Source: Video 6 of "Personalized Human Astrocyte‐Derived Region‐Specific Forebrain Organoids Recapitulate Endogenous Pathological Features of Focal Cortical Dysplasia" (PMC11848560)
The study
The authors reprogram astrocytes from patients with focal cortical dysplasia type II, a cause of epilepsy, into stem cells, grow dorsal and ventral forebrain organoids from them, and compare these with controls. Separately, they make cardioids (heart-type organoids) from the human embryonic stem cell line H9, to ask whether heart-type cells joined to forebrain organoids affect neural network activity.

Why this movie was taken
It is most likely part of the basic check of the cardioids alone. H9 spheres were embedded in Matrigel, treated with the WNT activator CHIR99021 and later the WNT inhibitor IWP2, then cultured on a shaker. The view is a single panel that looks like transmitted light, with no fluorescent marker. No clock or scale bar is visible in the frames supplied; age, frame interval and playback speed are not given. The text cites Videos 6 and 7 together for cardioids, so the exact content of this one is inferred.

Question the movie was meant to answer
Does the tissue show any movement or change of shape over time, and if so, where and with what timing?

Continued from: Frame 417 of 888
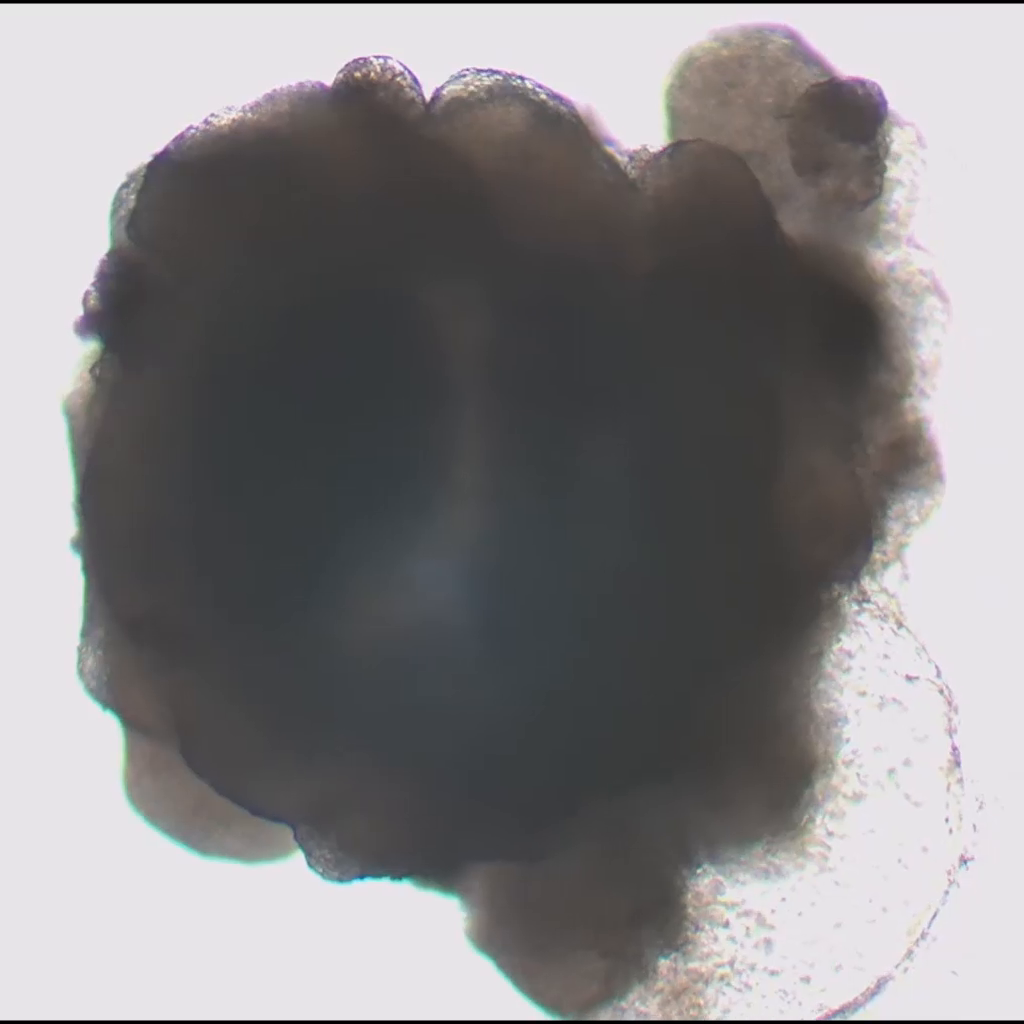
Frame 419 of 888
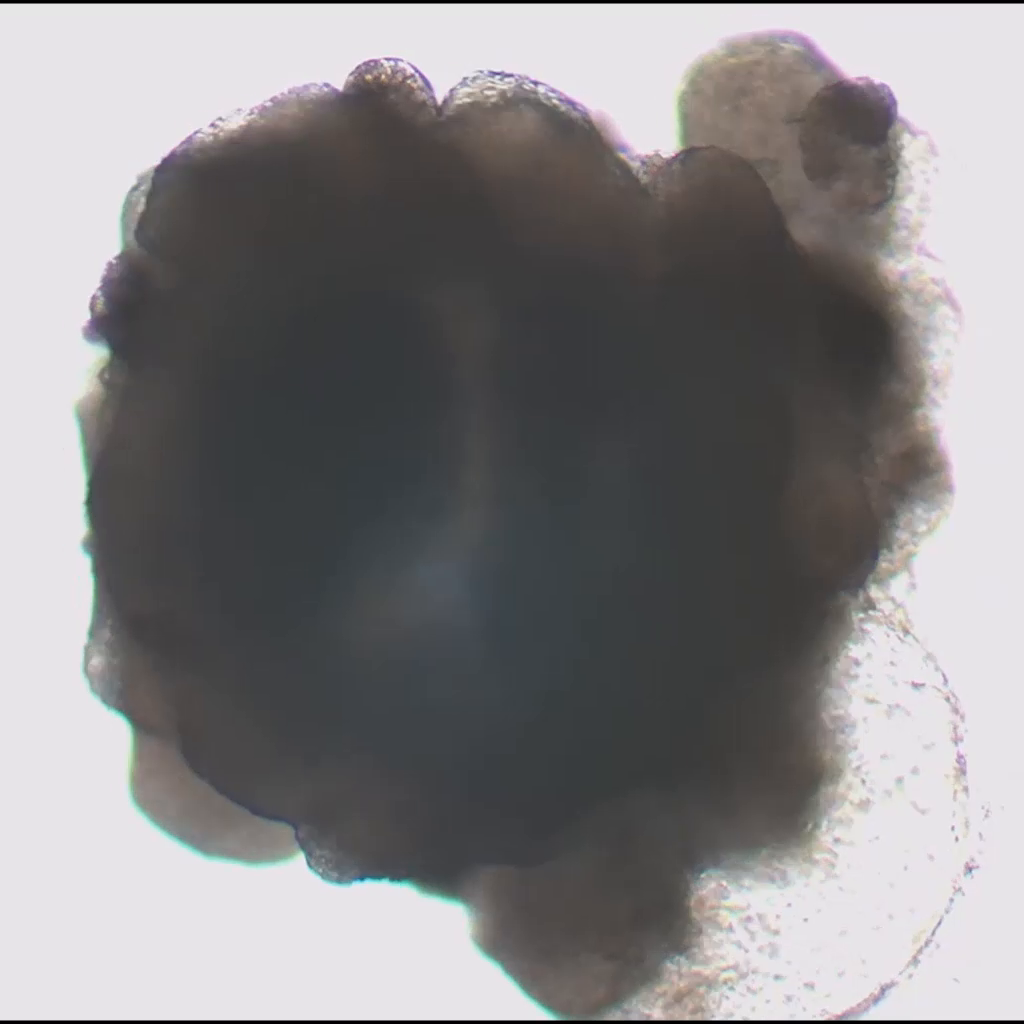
The organoid is in the outward phase of its sixth sway, which puts the early fifth one in a new light. Within two frames the upper lobes, the cyst and both upper flanks move toward the side with the thin-walled bulge, and the cyst also dips. The lowest lobe and bulge rim move roughly half as far, and the margin between the lower lobes hardly at all. The organoid has not yet narrowed at this early stage of the stroke.

The fourth and sixth sways began about 139 frames apart, close to two of the earlier 67 to 75 frame gaps, with the fifth falling early between them. The fifth could have been a premature beat. Cardiomyocytes still refractory might then have ignored the pacemaker impulse due near 348, leaving a compensatory pause until the next one; no stroke occurred at that time. The mechanism is a guess, because movement alone does not report excitation. Random jolts would be less likely to land back on schedule, though regular external disturbance with one extra knock remains possible.

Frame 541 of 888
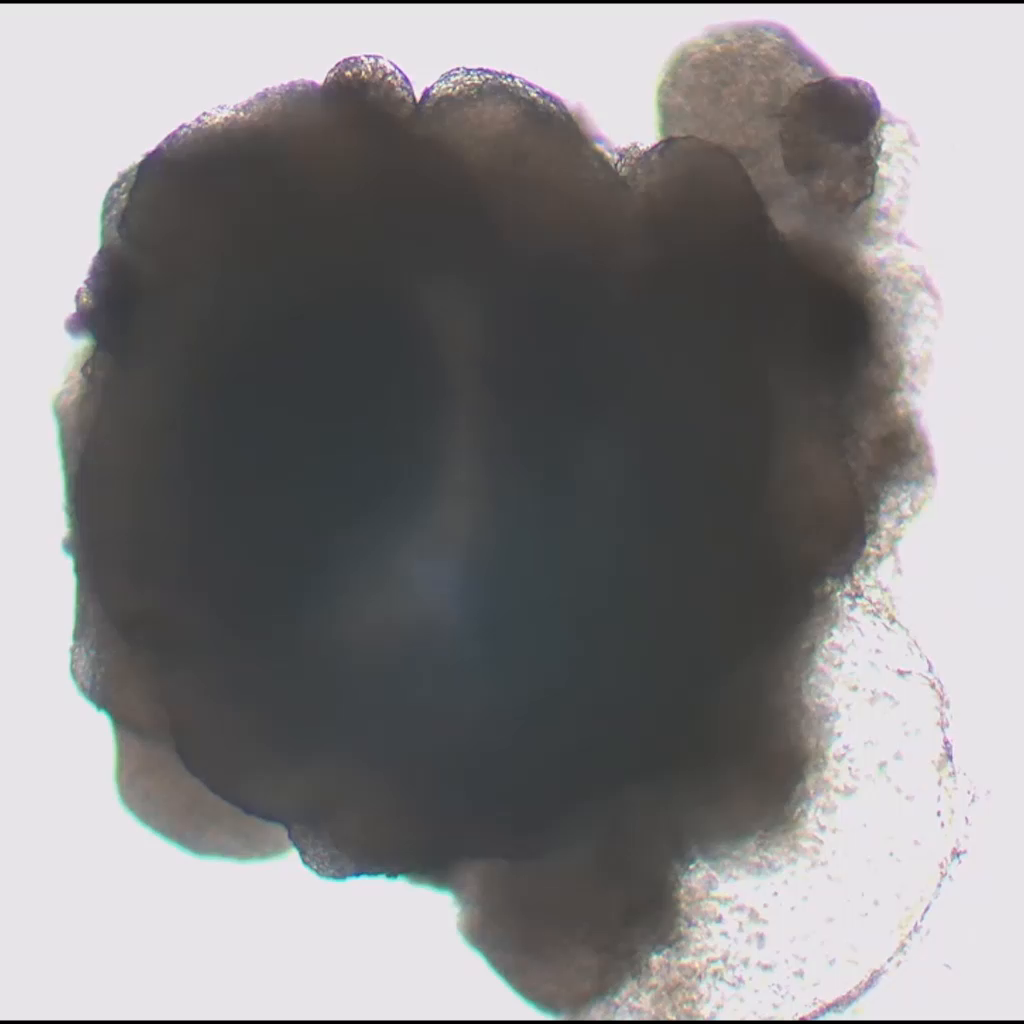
The organoid completes its sixth sway, recovers and then rests longer than a 71-frame rhythm allows. The stroke peaks near frame 423 with the mid-height narrowed by about 1.3%. The flank opposite the thin-walled bulge is only partly back at 439, is near rest by about 460 and creeps outward only slightly through 541. The cyst regains its height soon after the peak, before most of its sideways return. A fast stroke followed by slow recovery recurs, as expected if cardiomyocytes shorten together, then relax while elastic tissue pulls the mass back against drag.

No stroke follows near 488, where another beat would fall. The impulse was probably absent or failed to spread. This pause has no early beat before it, so a compensatory pause cannot explain it. Intermittent firing by immature pacemaker-like cells, or patchy conduction, would fit; occasional external jolts would too, although the repeated narrowing favours force within the tissue.

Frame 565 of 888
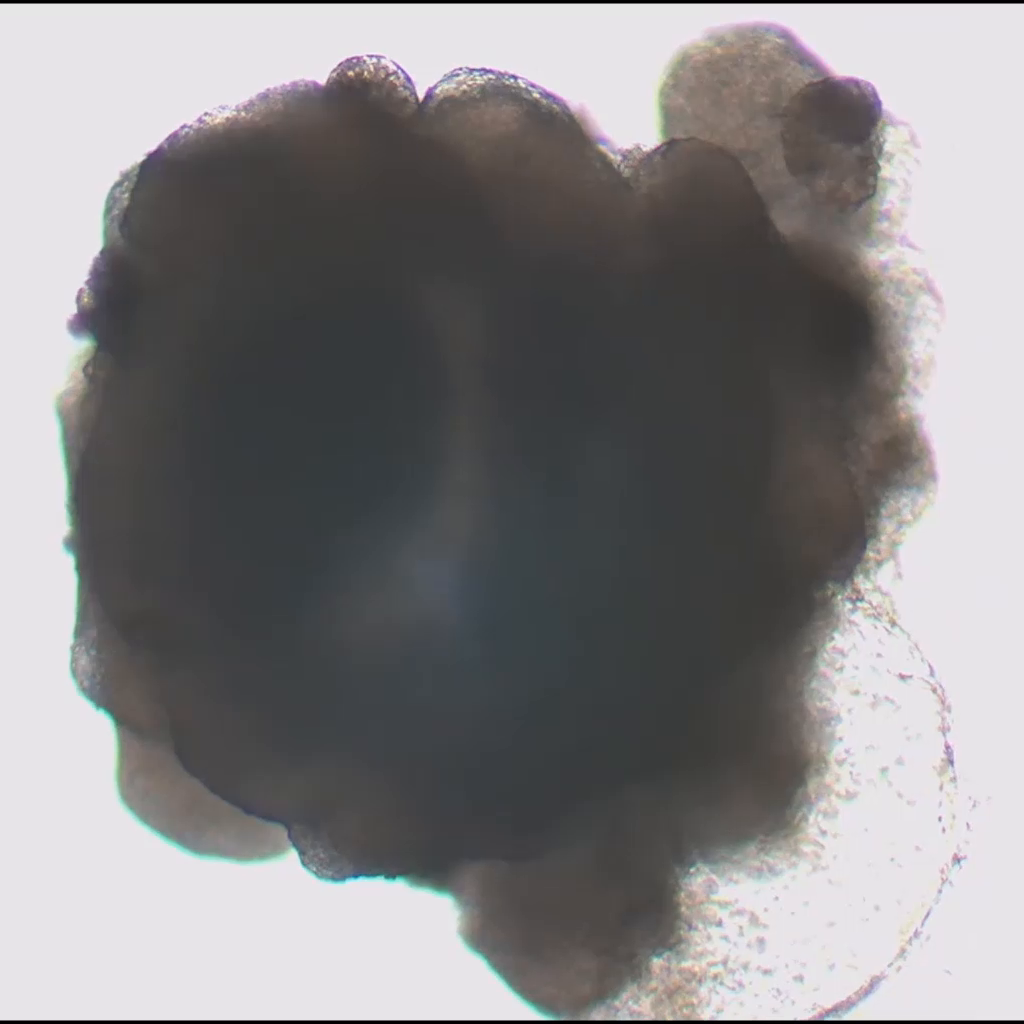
The organoid rests through most of this interval and then begins a seventh sway. Its outline is nearly unchanged until about frame 563. By 565 the upper lobes, the flank opposite the thin-walled bulge and the cyst have moved slightly toward the bulge side, and the cyst dips a little. The lower lobes and bulge rim move less. The shift is small, but its direction and regional pattern match earlier onsets, so it is probably the first part of a stroke.

This onset falls about 149 frames after the last, roughly twice the 71-frame interval, with no sway near 488. One guess is that pacemaker-like cells kept firing while an impulse failed to spread through the cardiomyocytes. With so few onsets, the match could be chance, and external jolts remain possible. The tissue has not narrowed at this point, so the contracting region is still hidden.

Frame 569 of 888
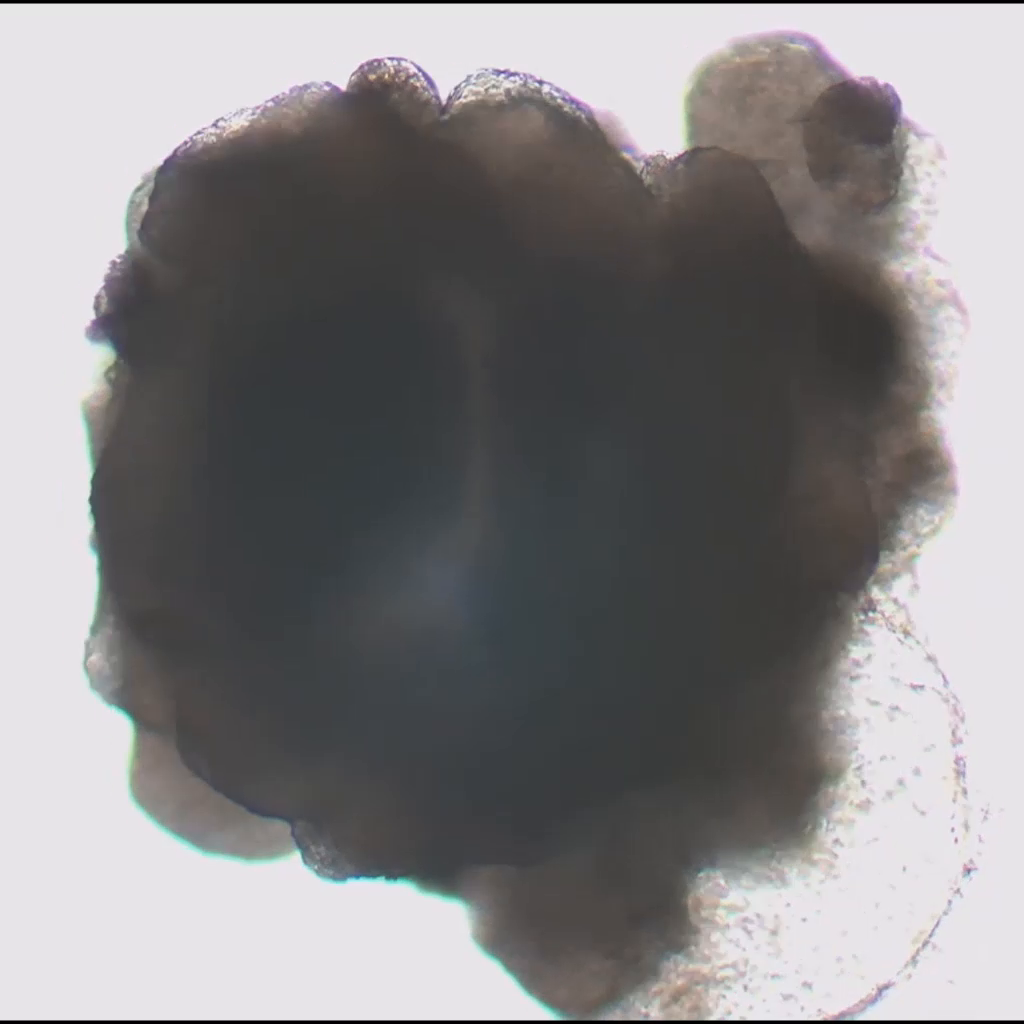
The organoid nearly completes the outward phase of its seventh sway, confirming the stroke I called probable at 565. The upper lobes and cyst travel at a high, almost steady speed from 565 to 569, and the flank opposite the thin-walled bulge is still moving at the end. A short, rapid displacement suits cardiomyocytes excited almost together through gap junctions, with calcium entry and release driving sarcomere shortening.

Displacement is largest in the upper lobes, about half as large in the lower lobes and bulge rim, and very small at the margin between the two lower lobes. The cyst side also dips. The mass may be held near this lower margin while contraction elsewhere swings it, and neighbouring lobes moving by such different amounts must strain the tissue between them.

The organoid now begins to narrow at mid-height, by about 0.8%, as the flank on the bulge side lags behind the opposite one. That is the expected sign of shortening somewhere between them, though tilt could contribute. The return stroke has not begun, so this event does not yet add evidence about relaxation.

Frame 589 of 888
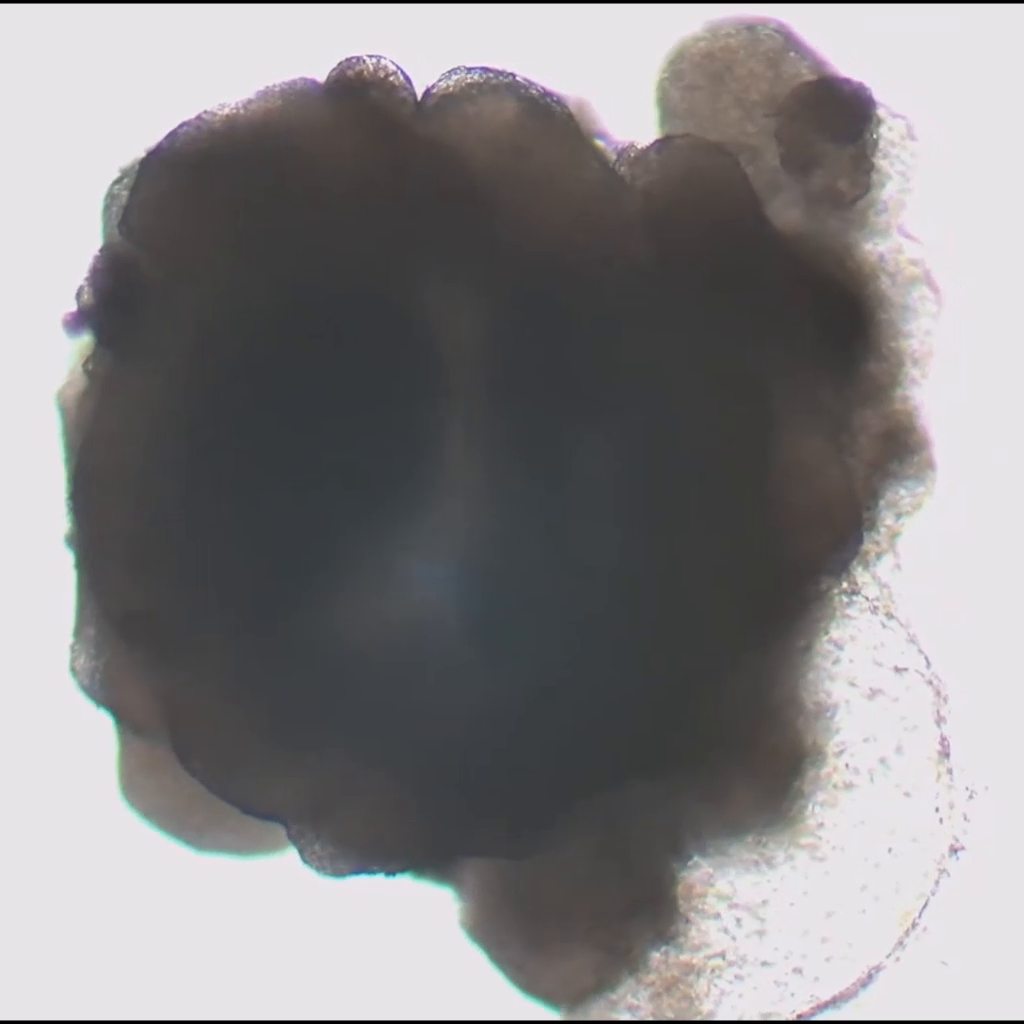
The organoid passes the peak of its seventh sway at about frame 571 and relaxes, with a return far slower than the outward stroke. The flank opposite the thin-walled bulge reverses by 573 and drifts outward steadily through 589, when over 90% of the excursion is undone. This asymmetry fits cardiomyocytes that shorten almost together, then lose tension gradually as calcium is pumped back into the sarcoplasmic reticulum or out of the cell, with elastic tissue supplying the recoil. A knocked mass settling in the medium could look similar.

The organoid is narrowest just after the peak, about 1.7% below its resting mid-height width, and regains roughly two-thirds of that by 589. Shape and position therefore recover together, which fits falling tension better than settling of a rigid mass.

The cyst and upper lobes travel farthest, the bulge rim and lower lobes about half to three-quarters as far, and the margin between the lower lobes only a little, so the lower edge again moves least. The cyst side also rises early, suggesting out-of-plane tilt or bending of the cyst wall.

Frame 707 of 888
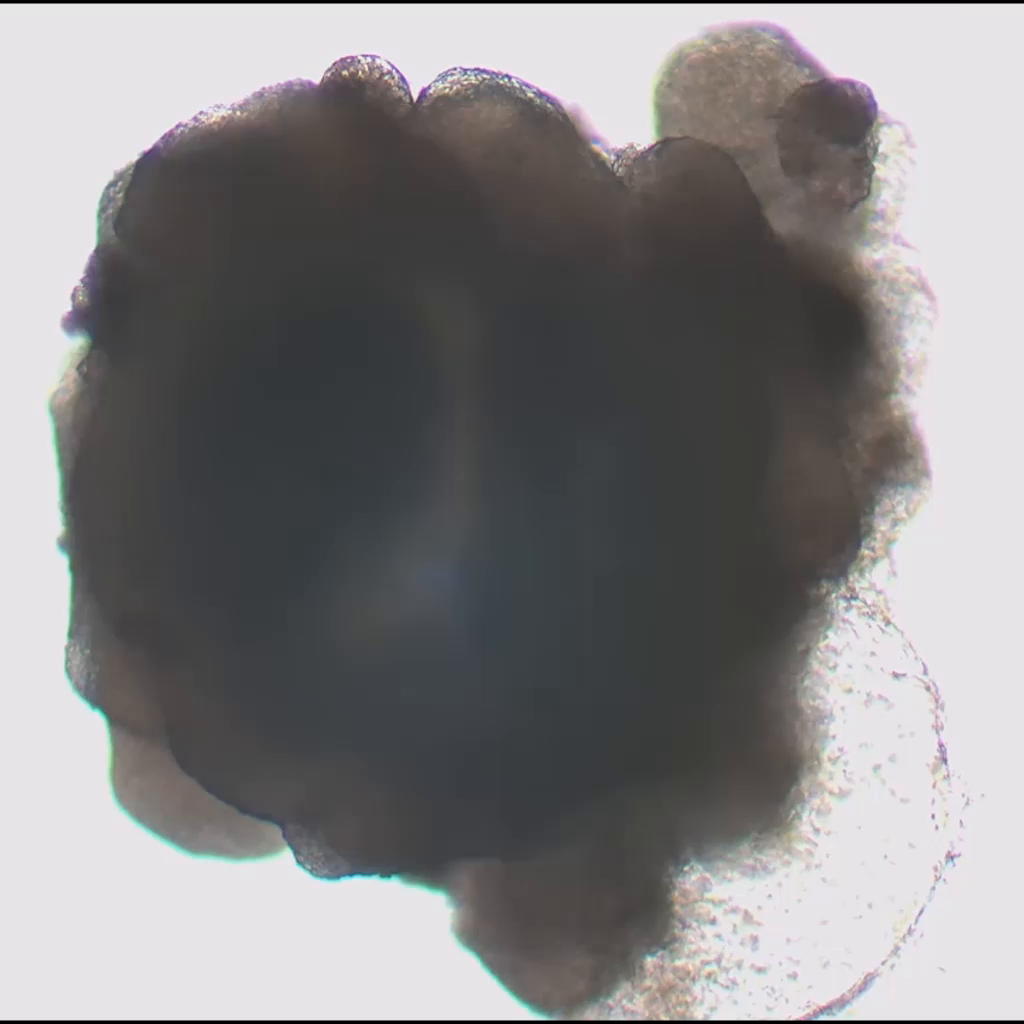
The organoid finishes relaxing from its seventh sway by about frame 600 and then stays mechanically quiet for about 100 frames. Its mid-height width is back to the resting value by 609, and the outline then creeps by no more than about 0.2% of its width through 707. Cardiomyocytes, if they drive the sways, would be relaxed here, with elastic tissue and drag setting the resting shape.

No stroke occurs near 636, where the 71-frame spacing would place one. The pacemaker-like cells probably skipped or an impulse failed to spread, though the absence of any external jolt would look the same.

Recovery again carries the mass past its former resting place. Compared with the rest before this sway, the cyst lies about 0.4% of the organoid's width farther from the bulge side, and the lowest lobe about 0.7%. The lower edge moves least during a stroke yet slips farther between strokes, perhaps because its contacts with matrix or dish are viscoelastic.

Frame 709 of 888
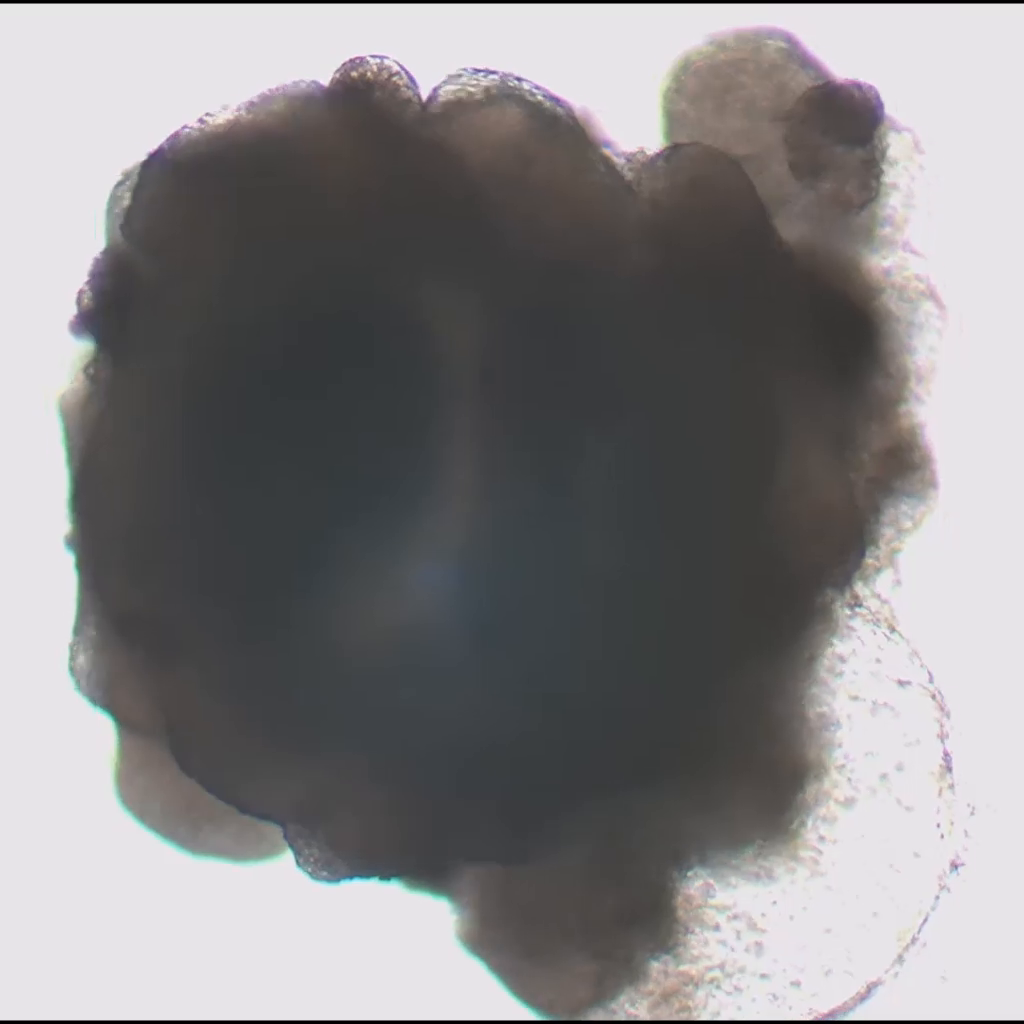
The organoid begins an eighth sway after its long rest, so the earlier silence was a pause rather than an end to activity. Movement starts abruptly at about frame 707 to 708, and by 709 the upper lobes have gone farthest, with the cyst and the flank opposite the thin-walled bulge close behind. This abrupt start would suit cardiomyocytes excited almost together through gap junctions, with the brief calcium rise shortening sarcomeres across a large patch. A sharp knock could be as quick.

The lower lobes and bulge rim shift a little over half as far, and the margin between the lower lobes has not moved. The cyst side dips, so tilt or deformation accompanies the sway. The organoid has not narrowed yet, so the contracting region is still hidden.

Onsets near 416, 565 and now 708 are about 149 and 142 frames apart. Slower pacemaker firing would explain this more simply than the skipped beats I proposed, though every second impulse failing to spread would look the same.

